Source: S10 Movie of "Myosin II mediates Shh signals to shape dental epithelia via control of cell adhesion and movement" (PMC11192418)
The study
The authors use the embryonic mouse incisor to ask how the motor protein non-muscle myosin II and Shh signalling act in the dental epithelium as it invaginates into the mesenchyme, using mouse genetics, cultured mandibles, drugs and live imaging.

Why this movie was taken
It is one of a set comparing drug conditions. An E13.0 mandible slice, cut sagittally, was treated with cyclopamine (blocks Shh signalling) plus calyculin A (myosin light chain phosphatase inhibitor, used to activate myosin II). Membranes carry the mTmG reporter: green where Cre (K14-CreER, epithelial) has recombined, red where it has not. Two-photon time-lapse, one frame every 5 min; printed clock (h:min) 00:00 to 04:55. Scale bar 20 µm. Dots and lines are manually tracked cells in the posterior part of the bud; their colour gives displacement on the 0–30 µm scale. Single panel; the untreated and cyclopamine-only conditions are in other movies.

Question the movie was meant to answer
How do posterior epithelial cells move, in direction and distance relative to the midline of the bud, under this combined treatment?

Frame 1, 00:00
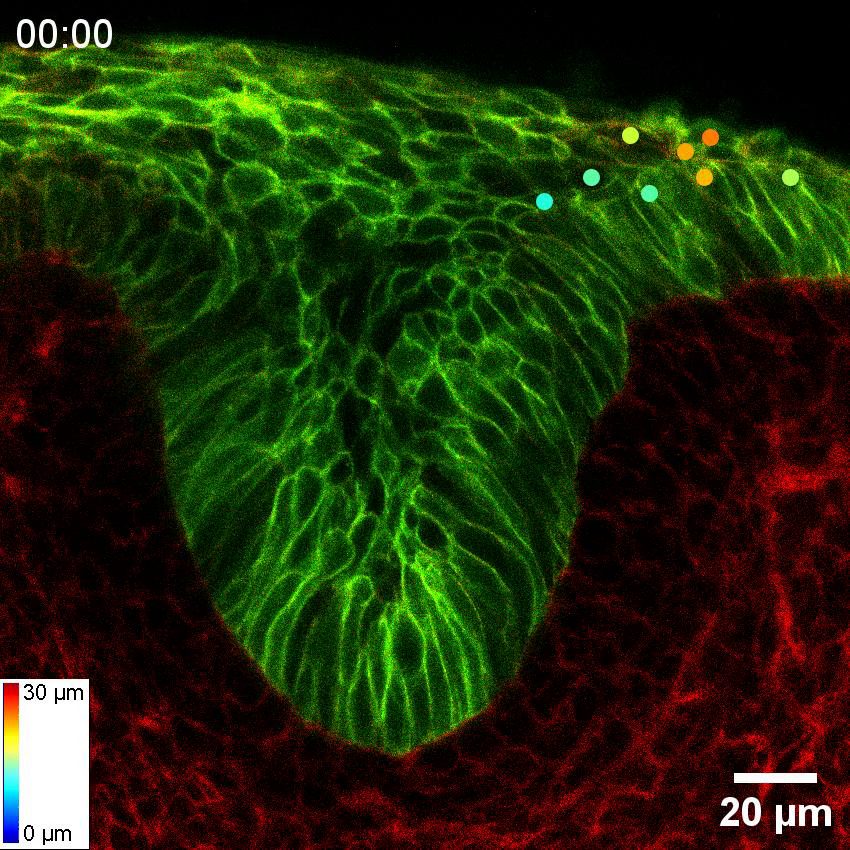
The E13.0 incisor bud is an epithelium that has already folded deep into the jaw mesenchyme. Recombined mTmG outlines its K14-lineage cells and stops abruptly at the boundary with unrecombined mesenchyme. Tall basal cells line that boundary, fanning toward the rounded tip and leaning obliquely along the flanks. Inside them lie rounder suprabasal cells, and flattened superficial layers bridge the bud mouth. In molar buds, suprabasal cells intercalate and pull toward the midline, narrowing the neck, in a process that needs actomyosin contractility (PMC4784948); Shh drives that rearrangement and deepens the bud without altering proliferation, while vertical basal divisions add suprabasal cells (PMC4760321). Whether the incisor works the same way is what this study asks.

Here cyclopamine blocks Shh signalling while calyculin A should keep myosin light chain phosphorylated. The test is whether forced contractility lets posterior cells travel toward the midline without Shh input. Calyculin also inhibits other PP1/PP2A targets, so any effect may not be myosin's alone.

At time zero the tissue looks intact: the epithelium is continuous and the mouth still broad. Eight tracked cells sit in the upper posterior epithelium, from the bud shoulder outward. Because their displacement values are already above zero, they probably encode each cell's whole-movie total, roughly 11 to 24 µm, with the smallest nearest the midline. Direction cannot yet be read.

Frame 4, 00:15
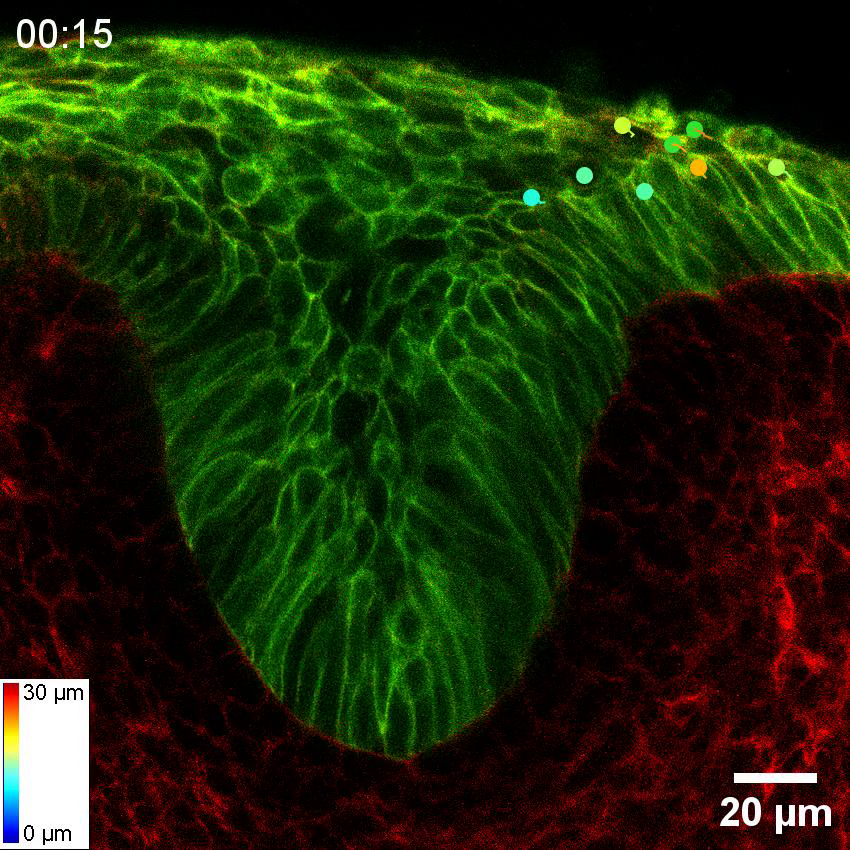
Posterior surface epithelium has begun shifting toward the bud midline, with Shh signalling blocked and calyculin present. All eight tracked cells move that way and slightly toward the oral surface. Several outer cells cover about 3–4 µm, against only 1–2 µm for the two slowest, nearer the bud. Unequal travel suggests more than rigid drift: the sheet may be shortening or its cells rearranging, as heightened actomyosin tension could cause. The bud tip barely moves, and the posterior mesenchymal corner shifts by only about 1 µm. This early pace exceeds the average implied by the whole-movie totals, so it could be a rapid contraction or partly settling of the slice.

Six track colours stay constant, supporting the whole-movie reading; two dots turn green while their trails do not, probably an annotation change.

Near the tip, an oval basal cell swells, then shows a much smaller outline. It may be entering mitosis, but a focal shift at 00:15 prevents confirming division.

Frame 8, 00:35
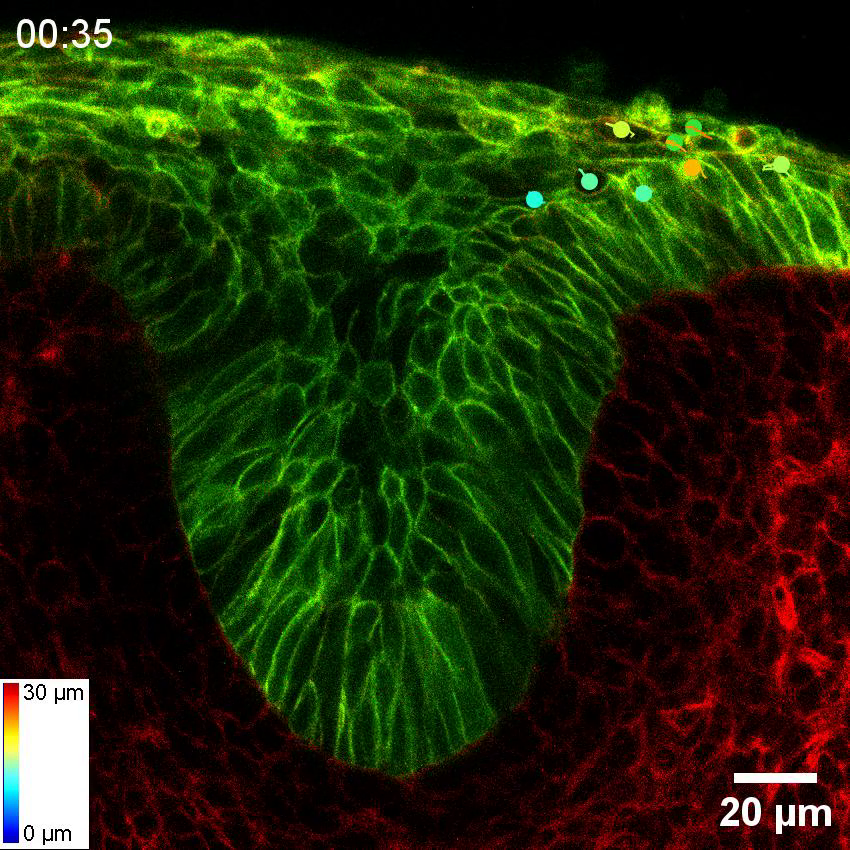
Posterior epithelial cells have not sustained their early drive toward the midline. Most surface cells advance for about 5–10 min, two of them by roughly 3 µm, then slip back by 00:35, leaving hooked tracks. Net travel since 00:15 is only about 1–2 µm or less, and the outermost cell ends slightly farther out. The orange-tracked cell keeps a small midline gain. If calyculin has raised myosin activity, that is not giving steady advance over these 20 min; tension may be building and releasing without stable neighbour exchange. The nearby mesenchymal edge does not recoil outward with the cells and shifts slightly inward instead, so the slipping is not simple drift of the whole slice.

The slip does coincide with a change at depth: the bud tip lies about 4–5 µm deeper, nearly all after 00:25, while the oral surface does not sink and the upper bud is perhaps 3–4 µm narrower. That fits slight bud elongation, but cell outlines change with focus, so a different section plane could mimic it and could exaggerate the cells' recoil. The basal cell suspected of entering mitosis yields no identifiable daughter pair, so division remains unconfirmed.

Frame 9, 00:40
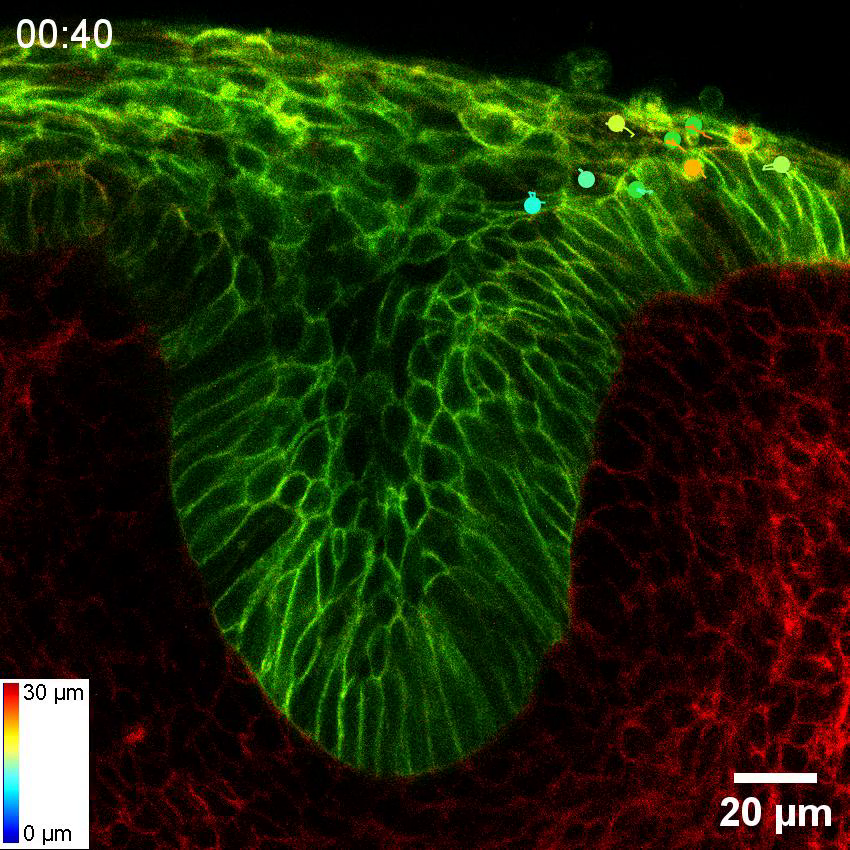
Posterior epithelial cells are moving toward the midline again, but only some of them. A cell over the bud shoulder and a superficial cell nearer the oral surface each gain about 2 µm, while the outermost cell and the orange-tracked cell stay put to within about 0.3 µm. The cell closest to the bud moves mostly deeper, by about 1.4 µm. Because the posterior mesenchymal corner barely shifts, these unequal steps are hard to explain by whole-slice drift. They suggest local pulling or slight rearrangement rather than a sheet moving as one, although 2 µm in one interval is no larger than the earlier gains that were lost. Calyculin-driven contractility may be acting unevenly, but myosin is not visible here.

The bud tip neither deepens further nor rebounds. Basal and suprabasal outlines inside differ greatly while the bud's contour holds, so a focal shift is likelier than wholesale neighbour exchange within five minutes.

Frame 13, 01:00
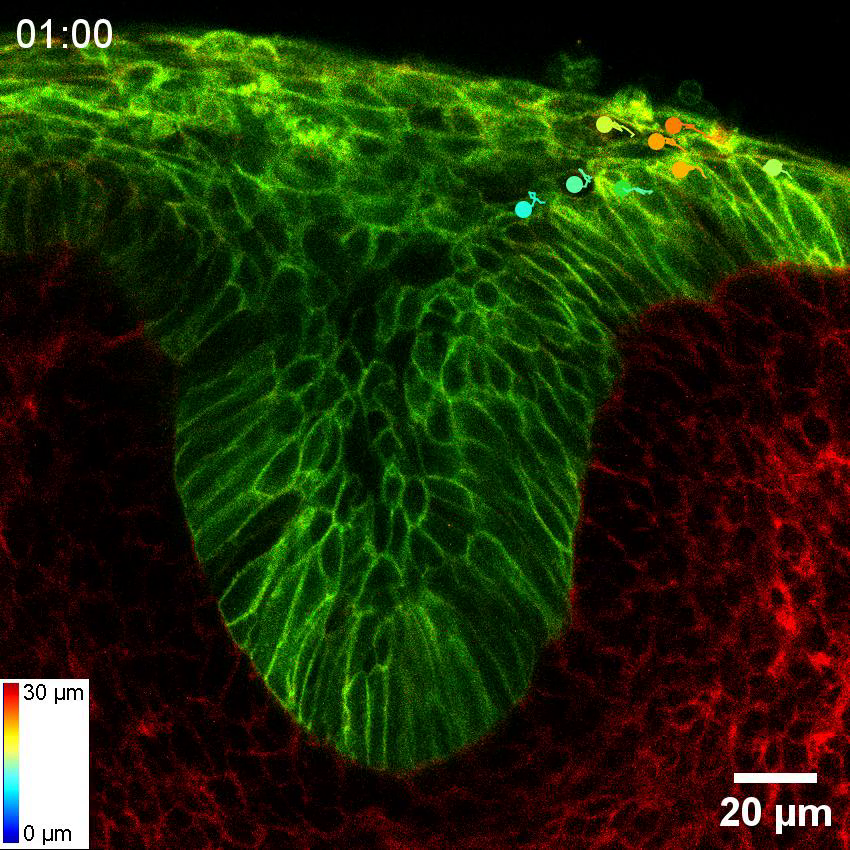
Posterior epithelial cells are now advancing steadily toward the bud midline, without the backslide seen earlier. All eight gain ground over these 20 min: about 4–5 µm for the two rear superficial cells, about 3 µm for most others and about 2 µm for the outermost. This weakens the idea that forced contractility only produces transient tugs.

The rear superficial cells outpace the columnar cells beneath them and close by up to 2 µm on the cell ahead, while the outermost lags. The layers are probably sliding or shortening unevenly, as local actomyosin tension could cause, though neighbour exchange is not resolved. The adjacent posterior mesenchymal corner stays nearly still, arguing against whole-slice drift.

The bud itself hardly changes shape: its upper body narrows by no more than about 1 µm and its tip sits 1–2 µm shallower, so the surface movement is not matched by invagination.

Above the posterior surface, rounded bodies come into sharp focus by 00:50, the largest roughly 14 µm across with membranes inside it. Blurred outlines were already there at 00:25, so these are probably loose or shedding cells that predate this advance.

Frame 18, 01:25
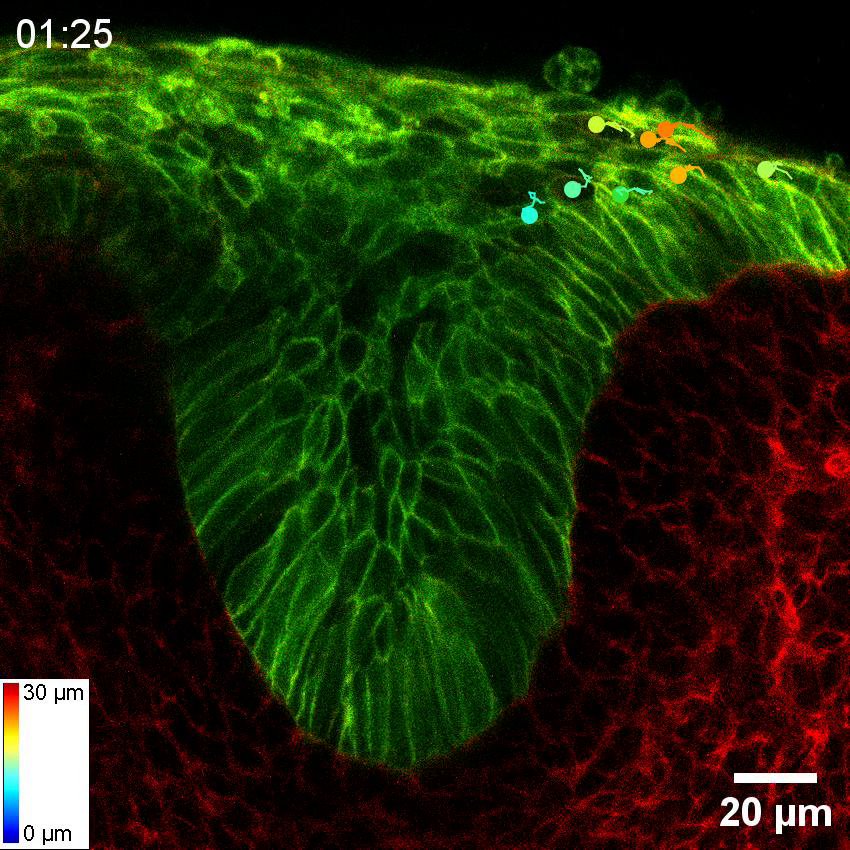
The posterior epithelium is no longer advancing as a unit and now shortens unevenly, but its pace is only partly recorded. Up to 01:10 the leading superficial and shoulder cells creep inward by about 1–1.5 µm while the others hardly move, so the steady run at 01:00 had already slowed. The images at 01:15 and 01:20 then repeat the one at 01:10, so the cells' apparent stillness there says nothing about the tissue.

By 01:25, after a gap of up to 15 min, the two rear superficial cells and the outermost cell lie about 2 µm closer to the midline. The cell closest to the bud lies about 1.5 µm farther out and 1 µm deeper, and its neighbours have sunk by roughly 0.5–1.5 µm. Cells behind are therefore closing on cells ahead, as local contraction or crowding at the bud shoulder would produce. These are ordinary speeds if spread over 15 min, not a sudden jump. Calyculin-driven tension could contribute, but so could compression against a neck that yields poorly without Shh.

Inner cell outlines also differ at 01:25, so a new section plane may account for part of the opposed movements. The tip does not deepen, so there is no sign of invagination progressing.

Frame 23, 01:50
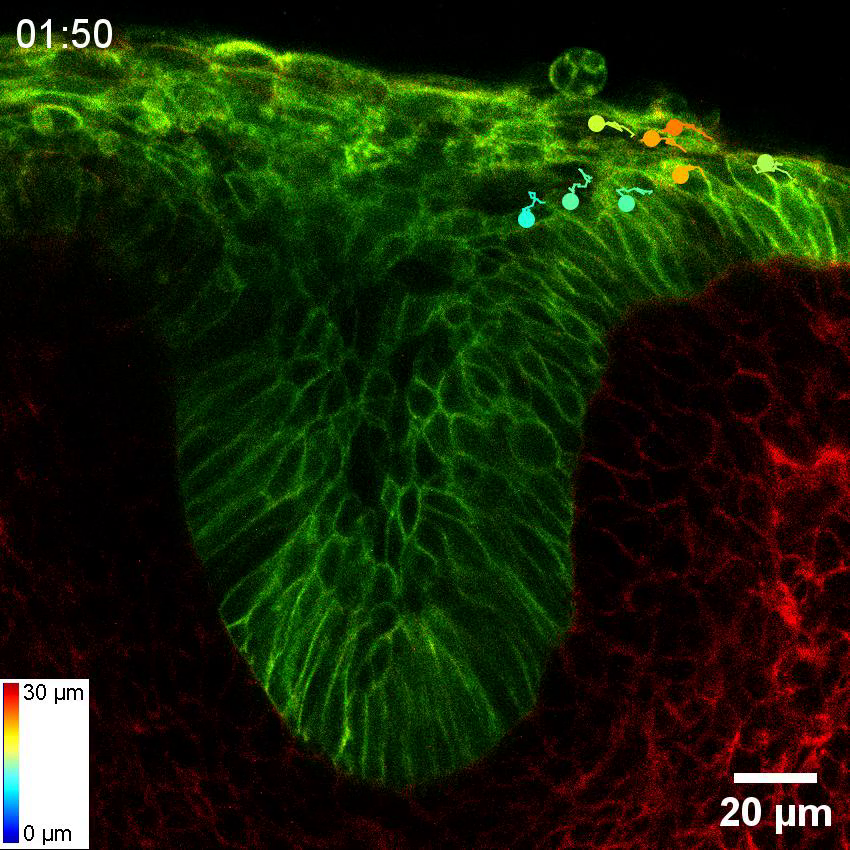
The posterior epithelium makes no net progress toward the midline in this interval. Its cells edge inward by up to about 2 µm until 01:40, then mostly slip back. The outermost cell keeps advancing until 01:45, then loses roughly 3 µm in the last five minutes. The rearmost superficial cell ends nearly 2 µm farther out, partly undoing the crowding noted at 01:25, while the leading superficial cell ends where it began. Calyculin-driven tension, if present, is still not being locked in by lasting rearrangement.

The three tracked cells nearest the bud instead sink by about 1–3 µm, mostly after 01:40, as the bud tip descends about 4–5 µm. That pairing could mean tissue being drawn down into the bud. However, epithelial and mesenchymal outlines both change over the same steps, and the posterior mesenchymal ledge sits about 2 µm higher, so a new section plane is at least as likely. The bud does not narrow clearly, and individual neighbour exchanges cannot be followed.

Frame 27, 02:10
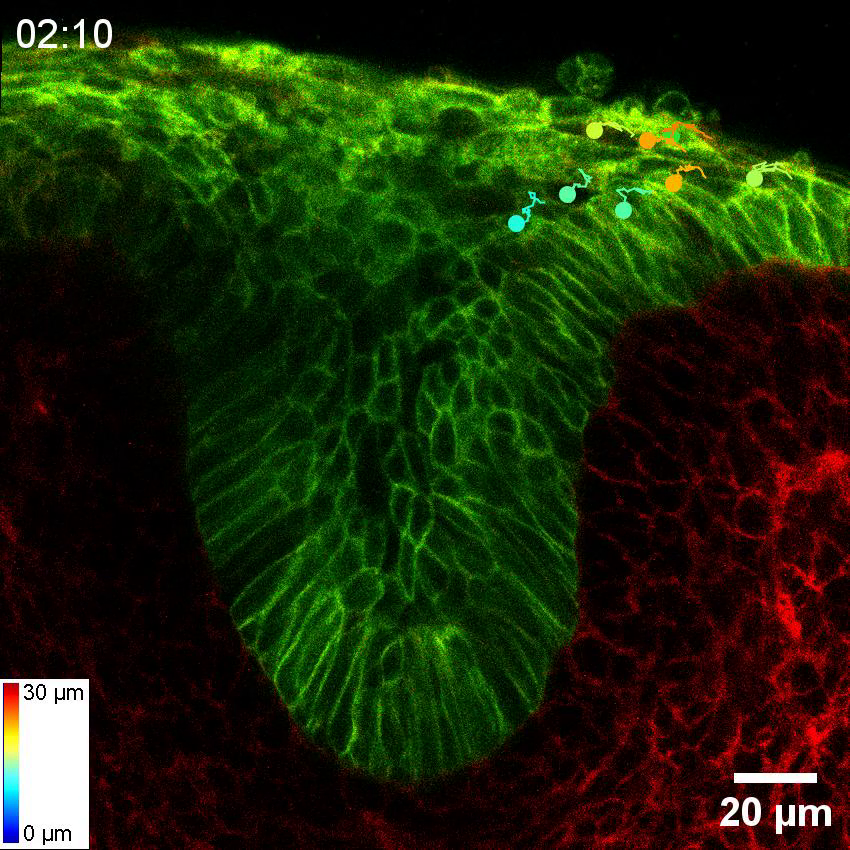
The posterior epithelium resumes a modest advance toward the bud midline, and most of its cells also sink. The outermost cell recovers what it lost, moving about 2.5 µm inward and nearly 4 µm deeper. The cell nearest the bud gains over 2 µm by 02:05, then stalls, while the others gain about 1.5 µm or less. The next cell out from it rises nearly 2 µm toward the oral surface while the shoulder cell behind sinks, so displacement is still not sheet-like. The adjacent mesenchyme also descends, by up to 2–3 µm in its interior though barely at its edge. Some of the sinking therefore belongs to the tissue as a whole or to a shifted section plane.

The bud body shifts 1–2 µm posteriorly, opposite to the tracked cells, without clear narrowing. Its tip deepens a little further by 01:55, then rises about 2 µm. That loss undercuts the idea at 01:50 that tissue was being drawn downward, although changed inner outlines again suggest refocusing.

The large rounded body with internal membranes is still above the posterior surface, and a second, roughly 9 µm body becomes sharp over the rear superficial cells. They may be shed cells or detached blebs; their presence since the first hour means they are not a response to this step.

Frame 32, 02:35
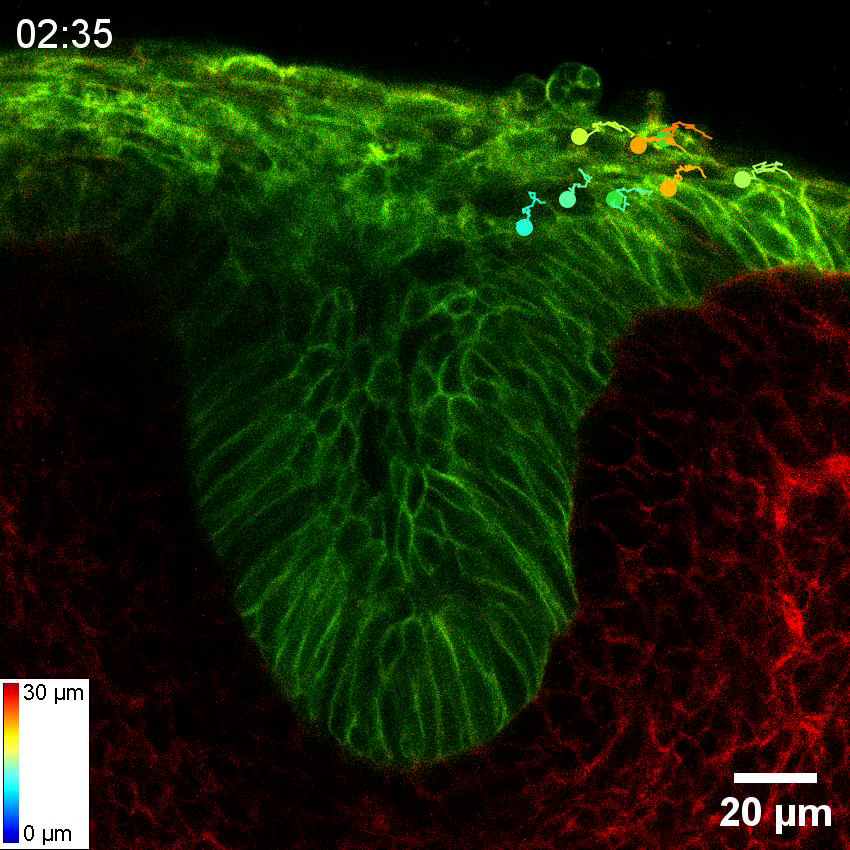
Posterior epithelium is shearing across its depth: superficial cells move toward the midline while deeper cells at the bud neck lag or reverse. The leading superficial cell gains about 3.5 µm and the outermost cell about 3 µm, mostly early, whereas the cell nearest the bud creeps nearly 2 µm outward. Their slow, opposed paths, beside a mesenchymal ledge that sinks only 1–1.5 µm, favour tissue deformation over whole-slice drift. The shoulder cell rises almost 3 µm toward the oral surface and closes on the cell ahead, consistent with crowding or limited intercalation. Calyculin-driven tension probably shortens the surface without drawing the neck cells along, although neighbour exchange remains unresolved.

The bud does not invaginate further: its tip lies about 3–4 µm shallower and the oral surface slightly lower. This could be axial shortening, but changed suprabasal outlines make refocusing likely. A rounded body with internal membranes persists on the surface and a paler one appears beside it, making shed or dying cells more plausible than simple blebs.

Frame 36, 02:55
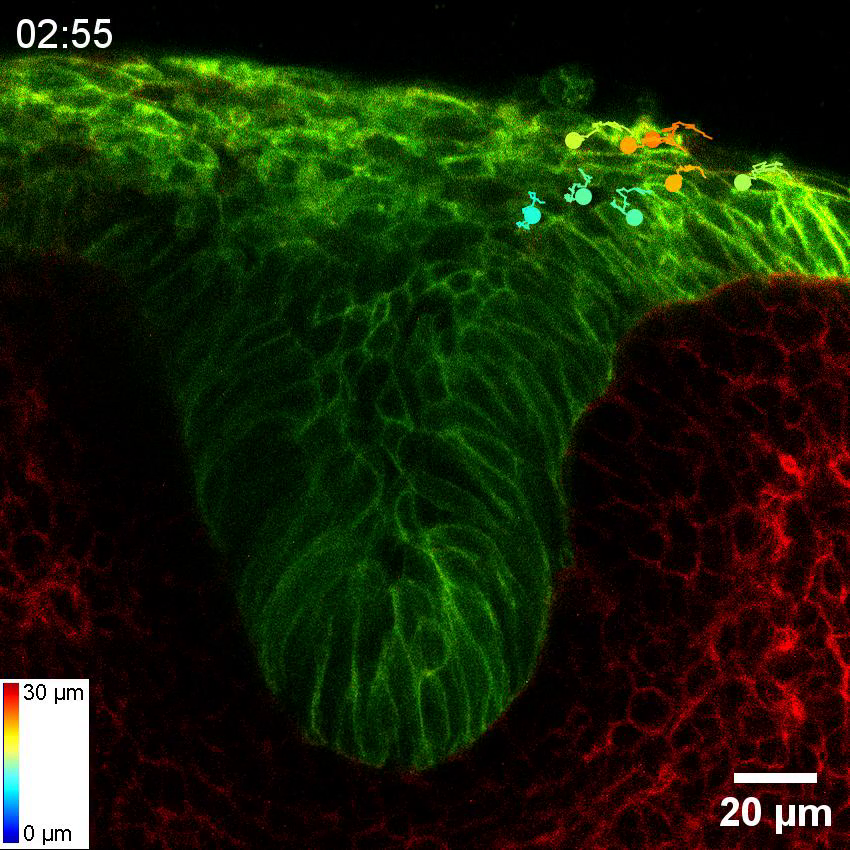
The deeper posterior epithelium now appears to move away from the bud midline while the superficial layer keeps creeping toward it. The two rear superficial cells gain a little over 2 µm and the leading one about 1.4 µm. All three cells nearest the bud retreat, by roughly 2–5 µm outward, and the nearest also rises 3 µm. The outermost cell slips back, then recovers, for no net gain.

The shoulder cell that had risen toward the oral surface steadily sinks about 4 µm and separates from the cell ahead, so the limited intercalation suggested at 02:35 was not retained. Tension held high by calyculin may shorten the surface while the neck cells fail to follow without Shh.

Much of the retreat is shared, however. From 02:40 the columnar layer and the adjacent mesenchymal edge appear 2–3 µm farther out too, and mesenchymal outlines are replaced. Over the same steps the lower bud looks about 6 µm slimmer and its upper body about 6 µm broader with the tip nearly level, as expected if the section passes into a different part of a tapering bud. The opposed motion of the layers is therefore only partly secure.

